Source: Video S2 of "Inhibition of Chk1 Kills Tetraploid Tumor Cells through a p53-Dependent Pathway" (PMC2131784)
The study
The authors compare human colon cancer cell lines (HCT116 and RKO) with tetraploid clones derived from them, which carry exactly twice the chromosome content. They study how the two kinds of cell divide and how they respond to loss or inhibition of Chk1 and to cisplatin.

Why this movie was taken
Tetraploid clones were already known to grow about 10% more slowly than their diploid precursors, so the authors filmed nuclear and cellular division in live cells. This movie shows untreated tetraploid RKO cells expressing histone H2B-GFP, which marks chromosomes (green). The green signal is overlaid on a grey image showing the cell bodies. There is a single panel. Cells were kept at 37°C in 5% CO2 and imaged at intervals on a laser-scanning confocal microscope. The frame interval, total duration and scale are not given, and no clock or scale bar is visible in the frames supplied.

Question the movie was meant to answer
How do the chromosomes and the cell body of an untreated tetraploid cell behave when it divides, and what is the outcome?

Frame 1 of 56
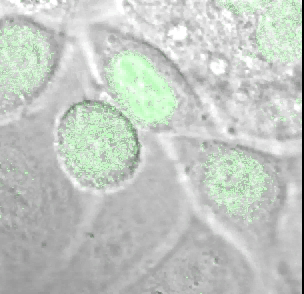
These are tetraploid RKO colon carcinoma cells, each with twice the chromosome content of its diploid parent. H2B-GFP sits in nucleosomes, so it reports how chromatin is packed and where it goes, while the grey image shows the cell bodies. In a normal division the chromatin condenses, the nuclear envelope breaks down and the cell rounds up. A spindle then aligns the chromosomes, sister chromatids separate, and an actomyosin ring splits the cytoplasm. A tetraploid cell must do this with double the chromosomes and, if it also inherited extra centrosomes, must cluster them into two poles or risk a multipolar split. The movie asks whether an untreated cell manages this.

Most cells here are in interphase: they are spread against their neighbours, and their H2B fills smooth-edged round or oval nuclei with no separate chromosomes. The central elongated cell has by far the strongest signal, which may mean more reporter expression, denser chromatin or simply better focus; brightness alone does not show that it is entering mitosis. The cell touching it is rounded and sharply outlined, with weak, diffuse H2B across most of its area. It could be mitotic with its chromosomes out of focus, or just poorly attached, since no condensed plate is visible. No cell is visibly segregating chromosomes yet.

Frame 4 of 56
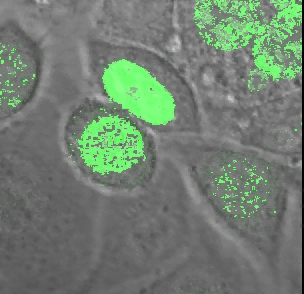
The rounded cell now shows its chromatin as one compact, roughly circular mass with a rim of H2B-free cytoplasm around it. The diffuse signal in the earlier frames was therefore probably out-of-focus light from this mass. The change comes abruptly in the last frame, while H2B weakens in the cells on either side and strengthens in the nuclei at the upper right, so a shift of focus or display contrast explains it better than sudden condensation. No plate or separating chromosomes can be seen. The mass could be an intact nucleus, early mitotic chromatin, or a plate viewed end-on.

The central cell keeps a smooth oval nucleus in a spread cell body, with a few small H2B-poor gaps that may be nucleoli, so its brightness is not a sign of mitosis. The large granular neighbour has two closely apposed nuclear masses and a small H2B-positive body beside them, possibly a micronucleus, which would suggest an earlier segregation error. Nothing has visibly divided.

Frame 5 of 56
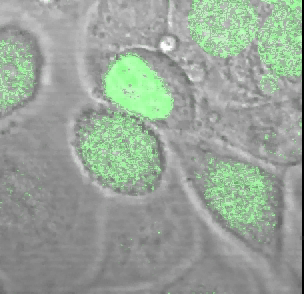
No cell has entered a recognisable step of division over this interval. The rounded cell's compact chromatin mass is gone: its H2B is again weak and diffuse, reaching almost to the cell edge, as in the first frame. Chromosomes are unlikely to condense and then decondense this way. H2B also looks stronger in the cells on either side, so focus or display probably accounts for both changes. This weakens the earlier suggestion of a plate viewed end-on, though chromosomes lying outside the focal plane remain possible.

The central cell still has one smooth-edged nucleus with small H2B-poor spots, consistent with an intact interphase nucleus. The nucleus is slightly broader and the cell's far margin looks a little more curved, too small a change to call mitotic rounding.

In the granular neighbour, the small H2B body is now round and separate from the two large nuclei. That strengthens the micronucleus reading, meaning chromatin probably left out of a main nucleus in an earlier division, which was not filmed here.

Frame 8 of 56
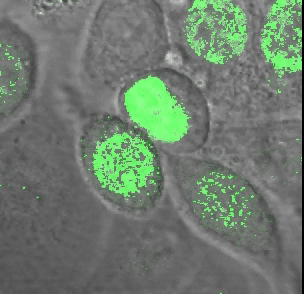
The central cell is drawing itself into a more compact, rounded body, and this is the first change that builds steadily across the interval. Its far margin bows into a continuous arc, a sharp edge appears close around the nucleus on the other side, and the whole cell shifts along its rounded neighbour. Loosening of adhesions and rising cortical tension, as in other cells entering mitosis, would produce this, though ordinary retraction or migration could too. Its chromatin is still one mass, now slightly indented on the side facing the wider cytoplasm. The H2B-poor spots are fewer, but the signal is near saturation, so condensation or nucleolar loss cannot be judged. Early prophase is possible but unproven.

The rounded neighbour again shows a compact H2B mass, now with gaps. Because the mass comes and goes with abrupt changes in display contrast across the field, an intact nucleus now seems likelier than mitotic chromatin. No chromosomes are visibly separating.

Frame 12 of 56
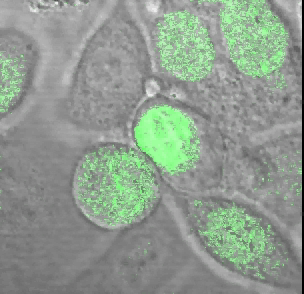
The central cell has not committed visibly to mitosis: its chromatin is still one undivided mass, and the signs of entry have not held up. Its far margin kept its rounded arc for most of the interval but is now faint and less curved. The indentation in the chromatin deepened, then gave way to a full oval with H2B-poor spots, probably nucleoli. A tilting or deformed interphase nucleus, or a changing optical section, explains this better than condensation, so the earlier suggestion of steady rounding and early prophase is weakened.

The rounded neighbour loses its compact mass again and shows diffuse H2B nearly to its edge, as twice before. Its outline is now more circular, but the simultaneous display change across the field prevents a mitotic reading.

The granular cell's two nuclei have moved relative to the central cell and toward the unlabelled neighbour, which has narrowed. Crawling or spreading of the granular cell probably contributes. Its small H2B-positive patch remains beside one nucleus.

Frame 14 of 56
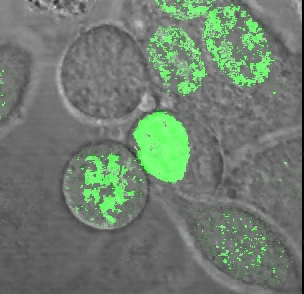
The rounded cell has entered mitosis and is most likely in prometaphase. Its H2B, diffuse at first and then uneven with gaps near the edge, has resolved into coarse, branching clumps inside a clear rim of cytoplasm, with no smooth nuclear border. Condensed chromosomes released by nuclear envelope breakdown and not yet aligned by the spindle would look like this. Display contrast also changed, but an equally dark display in frame 10 showed a smooth-edged disc in this cell, and the other nuclei keep their oval outlines now. The nucleus was therefore probably intact then, and its envelope broke down between frames 10 and 14. There is no plate yet, and the number of spindle poles cannot be told.

The unlabelled neighbour has rounded quickly from a spread teardrop to a near-circle, and its faint nucleus is no longer discernible. That suggests mitotic entry too, with cortical tension rising as adhesions loosen, but without visible H2B its chromosomes cannot confirm it. The central cell still has one smooth, undivided nucleus.

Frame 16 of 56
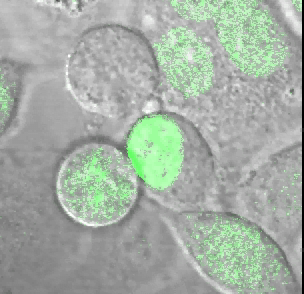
The rounded cell is probably still in prometaphase, since it stays circular and its chromatin remains unevenly massed near the middle. The coarse clumps are softened by a brighter display, and some H2B speckle now reaches almost to the cell edge. Yet the signal still falls away steadily from the centre, unlike the even disc this cell showed at similar brightness before it rounded fully. The clumps are thus hidden rather than dispersed, and a return to an interphase nucleus is unlikely. No plate or separating sets are visible.

The unlabelled neighbour holds its near-circular shape, although its edge toward the rounded cell becomes indistinct in the last frame. Slight respreading or a focus shift could explain that, so its mitotic entry remains unproven.

The central cell keeps one smooth oval nucleus with H2B-poor spots, probably nucleoli, which argues that it is still in interphase. Its far margin is a sharp arc again, but such rounding has already faded once without division. The spread, faintly labelled cell on its other side, which sends a process to the junction with the rounded cell, also keeps its form.

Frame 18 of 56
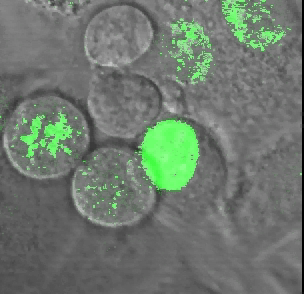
The unlabelled neighbour appears to have divided, giving the first division outcome in this movie. It tightened into a full circle, and one frame later two smaller round cells of similar size lie end to end in its place. Their combined volume, estimated from their diameters, roughly matches the single cell, as expected when an actomyosin ring splits a rounded mitotic cell. The furrow fell between frames, and without visible H2B we cannot say whether the chromosomes were shared equally.

There are now two round H2B-labelled cells, and their chromatin tells them apart. The one farther from the central cell carries coarse, branching clumps and several times more H2B signal than the other, so it is most likely the original round cell, displaced sideways and still in prometaphase. The one touching the central cell has only faint specks, as the spread, weakly labelled neighbour had in an equally dark display, and that neighbour is no longer spread where it was. It has probably retracted along its process and rounded up, which suggests mitotic entry, though the move itself fell between frames.

The central nucleus remains undivided.

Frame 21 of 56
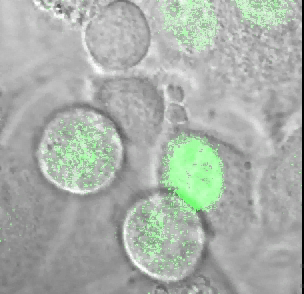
The unlabelled pair is leaving mitosis unequally. The daughter nearer the central cell loses its tight circle and extends into the gap between its neighbours, with a softer outline, while its sister stays round and sharp. Falling cortical tension and renewed adhesion probably drive this respreading, which supports the division called earlier. Two small round bodies become distinct beside the spreading daughter; they may be blebs or shed fragments, and their source is unclear.

The two round H2B-labelled cells separate. The newly rounded, faintly labelled one moves progressively around the central cell while staying in contact with it, and both keep their size, so neither has divided; rounding has probably loosened their hold on the dish. The original round cell shows its coarse clumps again before the display brightens and reduces them to speckle, so it is probably still in prometaphase. Neither cell shows a plate or separating sets.

The central nucleus remains one oval with small H2B-poor spots. The crescent on it follows the neighbour's edge, so it probably reflects overlap rather than condensed chromatin.

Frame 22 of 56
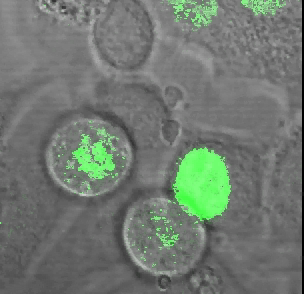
The second unlabelled daughter is now starting to leave its mitotic shape too. Its tight circle becomes a narrower, egg-shaped outline with a softer edge, while its sister has flattened until only part of its border stands out. Both daughters are probably relaxing cortical tension and rebuilding adhesions, the second later than the first, which fits a completed division. The two small bodies beside the flatter daughter have moved apart, so they are separate from each other, but their origin is still unknown.

The original round cell again shows an irregular, lobed H2B mass within clear cytoplasm. Its return along with a darker display confirms that the preceding speckle came from contrast rather than dispersal, and a smooth nucleus has not re-formed, so prometaphase continues to fit. No plate is visible.

The newly rounded cell keeps its full size, and its faint H2B is now gathered near the middle, as condensed chromosomes would be, though the signal is too weak to stage it. The central nucleus stays one smooth oval. Neither shows segregation.

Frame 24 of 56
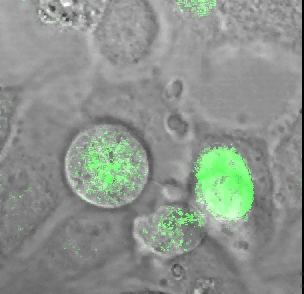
The newly rounded, faintly labelled cell is most likely dividing. Its profile abruptly shrinks to about half its former volume, estimated from diameter, while the original round cell keeps its full size, so a general focus shift is unlikely. At the same moment a bright, refractile round body of about daughter size appears over the central nucleus, where none was before, and then shifts back toward the shrunken cell. That body is probably the sister, pushed up out of the focal plane onto the central cell; it would mean that an actomyosin ring had already cut the parent in two between frames. The cell in focus then develops a broad bulge on the side away from the central cell, as softened cortex often does around cytokinesis. Death with shrinkage and blebbing would not explain the second body. Chromatin in the sister cannot yet be resolved, and no furrow was caught.

The original round cell stays circular; its branching clumps become fine speckle as the display brightens, with no sign of division. The second unlabelled daughter's edge softens further, consistent with continued respreading. The central nucleus stays undivided, with H2B-poor spots that argue for interphase.

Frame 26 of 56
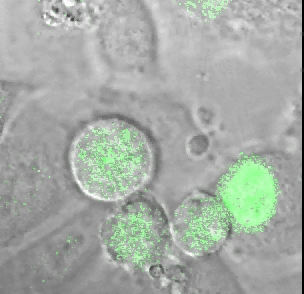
The newly rounded cell has divided in two, the first division here with H2B visible in both products. The sister that lay out of focus over the central cell drops beside the other, and both now appear as adjoining, irregular H2B-containing cells that become smoother and rounder. Each is well under the size of the still-round original cell, and their combined volume roughly fits one parent like it. The earlier bulge was therefore probably cortical instability around cytokinesis rather than death.

Both daughters received chromatin, which fits a two-way split by a bipolar spindle. Their faint signal matches their weakly labelled parent. No plate or anaphase was seen, however, and the speckled H2B cannot show whether the shares are equal.

The original round cell remains circular and undivided although it rounded before this cell did. The central nucleus shifts away from the nearer daughter, perhaps pushed, but remains one oval. Its dense crescent moves to that daughter's edge and then disappears, supporting overlap rather than condensation.

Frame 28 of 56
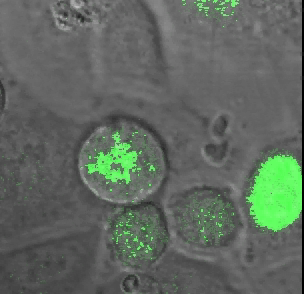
The two daughters are settling after their division. Their knobbly margins smooth out, as expected when cortical blebs retract after cytokinesis, and neither shrinks further or breaks up, which argues further against death. The daughter nearer the central cell broadens slightly and its edge softens, possibly the start of respreading, while its sister stays compact. H2B in both remains dispersed fine speckle, so chromatin is retained on both sides, but re-formed nuclei and equal shares cannot be shown.

The original round cell, still a full circle, shows its H2B as an off-centre, branching mass with a gap inside and a few separate specks. The darker display exaggerates the edges, but the daughters do not clump under it and the central nucleus stays smooth. Unaligned prometaphase chromosomes explain this best, so this cell has stayed in mitosis while a neighbour rounded and divided. The arms might reflect extra spindle poles or simply incomplete alignment; without a spindle marker this is a guess.

The central nucleus moves away from the nearer daughter and remains an undivided, smooth oval.

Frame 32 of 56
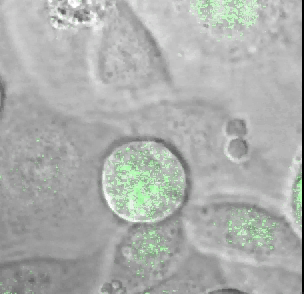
The two labelled daughters are respreading and now look like interphase cells, which strengthens the case for a completed two-way division. The daughter nearer the central cell goes first: it stretches steadily from a circle into a long, tapered cell, probably as cortical tension falls and new adhesions pull its margins out. Its sister stays compact longer, then becomes angular and softer-edged. H2B, which earlier reached almost to both cell margins, now lies within one oval area per daughter, surrounded by H2B-poor cytoplasm. Each has probably rebuilt a single nucleus around decondensing chromatin, with no separate fragments evident, though equal shares remain unproven.

The original round cell stays fully circular. Its branching chromatin draws into a smaller, then thicker off-centre mass before turning speckled as the display brightens. This fits prometaphase chromosomes being moved but not aligned, perhaps held by the spindle checkpoint; no plate or anaphase appears. Having stayed in this state since about frame 14, it is clearly slower than its neighbours, which divided within about five frames of rounding. The central nucleus stays undivided as it leaves the field, so its fate may be lost.

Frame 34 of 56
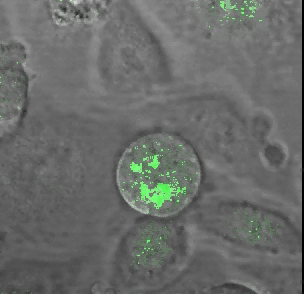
The original round cell's chromosomes now lie in separate groups, which further supports its long-standing mitotic state. A large, ragged H2B mass sits toward the nearer daughter, and two smaller clumps lie across a nearly H2B-free gap. The darker display sharpens them, but the daughters' H2B stays diffuse under the same contrast. Prometaphase chromosomes not yet gathered onto a plate would look like this, as would early anaphase cut obliquely. Three groups could also mean extra spindle poles, but one optical section without a spindle marker cannot show that. The cell is still a full circle, so cytokinesis has not begun.

A round labelled cell enters at the opposite edge, then develops a knobbly bulge with a notch beside it. Cytokinesis with cortical blebbing could explain this, as could death or an overlapping neighbour; most of the cell is out of view.

Both labelled daughters keep one oval H2B area, consistent with interphase. The central nucleus has left the field undivided, so its fate is lost.

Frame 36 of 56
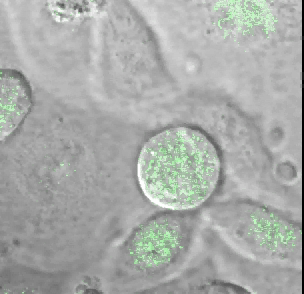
The original round cell has not divided, and its separate chromosome groups do not last. Its H2B first spreads into a broad network with two denser patches, then becomes fine speckle reaching almost to the margin as the display brightens. Chromosomes moving through the focal plane may contribute, but neither a plate nor two separating sets emerges, and the outline shows no furrow. This weakens the early-anaphase and extra-pole readings. In the same display, each daughter's H2B stays within one oval with clear cytoplasm around it, so the round cell's wide signal still fits a mitotic cell without a nuclear envelope, though out-of-focus light from a tall, round cell could do the same.

The round cell also slides toward the cleft between the daughters, as a weakly attached cell would. The cell at the opposite edge loses its knobbly bulge and becomes smooth and tapered. A retracted bleb or a neighbour leaving view could explain this; no fragmentation supports death, and no second daughter confirms cytokinesis.

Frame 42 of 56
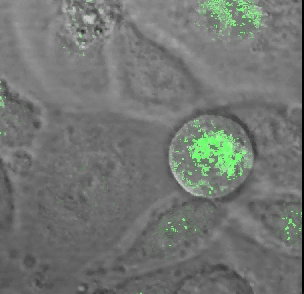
The original round cell is probably still in prometaphase, with its chromosomes gathering or coming back into focus. Its H2B stays finely dispersed at first, then concentrates on one side over the last three frames, ending as a thick, ragged, two-lobed mass with scattered specks across the cell. The concentration begins before the display darkens sharply, and in the last frame the nearer daughter's nucleus fades while this mass intensifies, so contrast alone cannot explain it. Microtubules may be pulling chromosomes toward a spindle equator while some remain unaligned. A narrow plate, separating sets and a furrow are all absent, and the cell remains a full circle. It has now been in mitosis for more than 25 frames, against about five for the neighbours that divided. A spindle-checkpoint arrest would fit, but this is a guess.

The nearer labelled daughter lengthens and flattens further, consistent with continued respreading after division.

The cell at the opposite edge partly leaves view, then returns with a rough margin and small round bodies beside it. Blebbing, retraction or death could produce this; its outcome is unresolved.

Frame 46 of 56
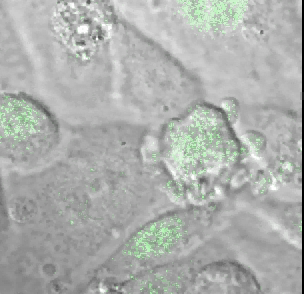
The original round cell has left its long rounded arrest, probably through an attempted anaphase, and its surface is now blebbing violently. Its chromosomes first gather into a broad, compact mass, then form a lobed, branching figure while the cell is still circular. Extra spindle poles could produce these arms, as could incomplete alignment, so the multipolar idea I had set aside is open again.

The cell then elongates, with small blebs at both ends and H2B in two unequal groups along that axis: one dense, one diffuse. Early anaphase, with a spindle pushing apart and a softened polar cortex, fits this, though focus may exaggerate the inequality. One frame later blebs surround an irregular body and H2B is only scattered specks, partly a brighter display. Blebbing could accompany a troubled cytokinesis, exit from arrest without division, or death during mitosis; RKO cells held in mitosis by drugs are known to die or to slip out undivided [PMC5997697]. No furrow or two daughters are visible yet.

The cell at the edge is smooth and domed again, which argues against its death. The nearer daughter keeps a single oval nucleus.

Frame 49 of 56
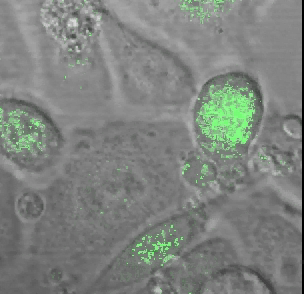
The original round cell's violent blebbing ends without two comparable daughters, leaving one large cell and a cluster of small bodies at its base. The cell first breaks into a knobbly, fragmented profile, then abruptly smooths into a dome and becomes an egg shape narrowed toward the debris. Most of its H2B is in one broad, dense mass within a clear rim, while one small body beside it holds separate H2B-positive pieces.

The signal rises while the neighbouring nuclei do not brighten in step, so display contrast alone cannot explain it; refocusing or chromatin regathering could. Failed cytokinesis or slippage out of the arrest, with chromosomes collected back into one cell, fits best. Death would shed chromatin-bearing fragments too and could end in a swollen body, but blebbing alone does not show it: another untreated tetraploid RKO cell filmed for this study blebbed as violently while splitting into several daughters that survived. The attempted anaphase I proposed earlier is weakened, since no separated sets followed, though a sister outside the focal plane is possible.

The nearer labelled daughter keeps one oval nucleus, so its division still looks successful.

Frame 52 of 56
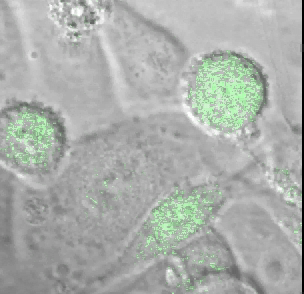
The original round cell is now a single rounded cell again, and no second daughter has appeared. It tapers toward the debris at its base, becomes a teardrop and then nearly a circle, close to its mitotic diameter, while the small bodies shrink to a knot at its edge. Renewed cortical tension and loss of attachment would do this. The body carrying H2B pieces is gone within one frame; it may have been reabsorbed, detached or left the focal plane.

Its H2B forms one dense, broad mass with clear cytoplasm around it, showing no paired sets, then becomes speckle nearly to the margin as the display brightens. The mass is now about as wide as this cell's own nucleus before mitosis and carries a similar signal, which fits one undivided nucleus re-forming from the whole chromosome set. The small bright balls of a dying nucleus are absent. This favours failed division or slippage over death, although a swollen dying cell is not excluded.

Fine projections, perhaps retraction fibres or microspikes, appear on this cell and the round cell opposite together, so a focus change may reveal them. The labelled daughter nearby stays spread and undivided.

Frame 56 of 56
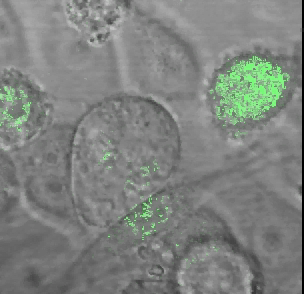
The large, very faintly labelled cell between the two round ones is letting go of the dish and rounding up, probably for mitosis. Its wide margin first sharpens, then pulls in quickly, exposing a neighbour, and it ends as a smooth, swollen bean shape. It is not the granular cell seen early on, whose nuclei are much more strongly labelled and left at the upper margin. Its H2B appears as faint patches around the nuclear region, then a clumpy band, and finally separate patches, which would fit condensing chromosomes, though the signal is too faint to exclude simple retraction.

The cell that had been arrested ends rounded and rough-edged, its H2B in one broad mass of about its premitotic nuclear size, with small H2B-positive flecks at its base. No second daughter or paired sets appear, so failed division or slippage remains likelier than death, but it has not respread and neither is proven. The round cell opposite shows a ring of H2B around a clear centre; this could be prometaphase chromosomes seen end-on or a nucleus with a large nucleolus.

The nearer labelled daughter keeps one nucleus. Two-way division is therefore possible for these tetraploid cells, but not assured.

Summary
Tetraploid RKO cells must condense, align and share twice the usual chromosomes while the cell rounds, splits and respreads. No time interval is given, so times are frame numbers. An unlabelled cell rounded by frame 14 and was two round cells by frame 18; both had begun respreading by frame 22.

A weakly H2B-labelled cell, spread until frame 17, was most likely the faint round cell of frame 18. It halved in volume by frame 23, as a sister-sized body appeared out of focus beside it, and was two H2B-containing cells by frame 26. By frame 32 each had flattened around one oval nuclear area.

The more strongly labelled round cell of frame 1 had an intact nucleus until about frame 10 and clumped chromosomes by frame 14. It stayed circular with unaligned chromatin until frame 44, blebbed violently in frames 45–47, and was one cell again from frame 48, with a single H2B mass that grew to about its premitotic nuclear size. A large, very faint cell rounded by frame 56. The brightest nucleus stayed undivided until it left the field around frame 34.

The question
The movie answers this partly, with two outcomes. One labelled tetraploid cell most likely divided in two within about five frames of rounding, leaving two spread daughters with one nuclear area each. A bipolar spindle with complete cytokinesis would give this. Another stayed in a prometaphase-like state for about 30 frames, then left it without a visible pair of daughters. Its chromatin regathered in one cell, so failed division or slippage is likelier than death, but neither is proven. The identity of the two cells rests on their different H2B levels, because both moved between frames 17 and 18. No metaphase plate, clear anaphase or furrow was captured, equal sharing cannot be measured, and display changes alter how chromatin looks. Two-way division therefore appears possible, not assured.

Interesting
1. Two cells, one labelled and one unlabelled, stayed round for four or five frames and divided; a third stayed round with condensed chromatin for about 30 and did not visibly divide. Unattached kinetochores or extra poles holding the spindle checkpoint on could explain this, as could light damage. The difference is clear; the cause is a guess. Add spindle and centrosome markers, vary laser dose, compare diploid cells and briefly inhibit Mps1.

2. The arrested cell's final H2B mass matched its premitotic nucleus in area and roughly in signal. Exit without division would double an already doubled genome; drug-arrested cells elsewhere also slip out without cytokinesis [PMC6274067]. I am moderately sure the mass is single, less sure that the cell lives, since it never respread. Use z-stacks, a nuclear-envelope marker, a caspase reporter and longer tracking.

3. In both sister pairs, the daughter nearer the central cell respread first. Contact with a spread neighbour might speed adhesion. The order is fairly clear, but two pairs could be chance. Test with sparse cultures, micropatterns and a paxillin reporter.

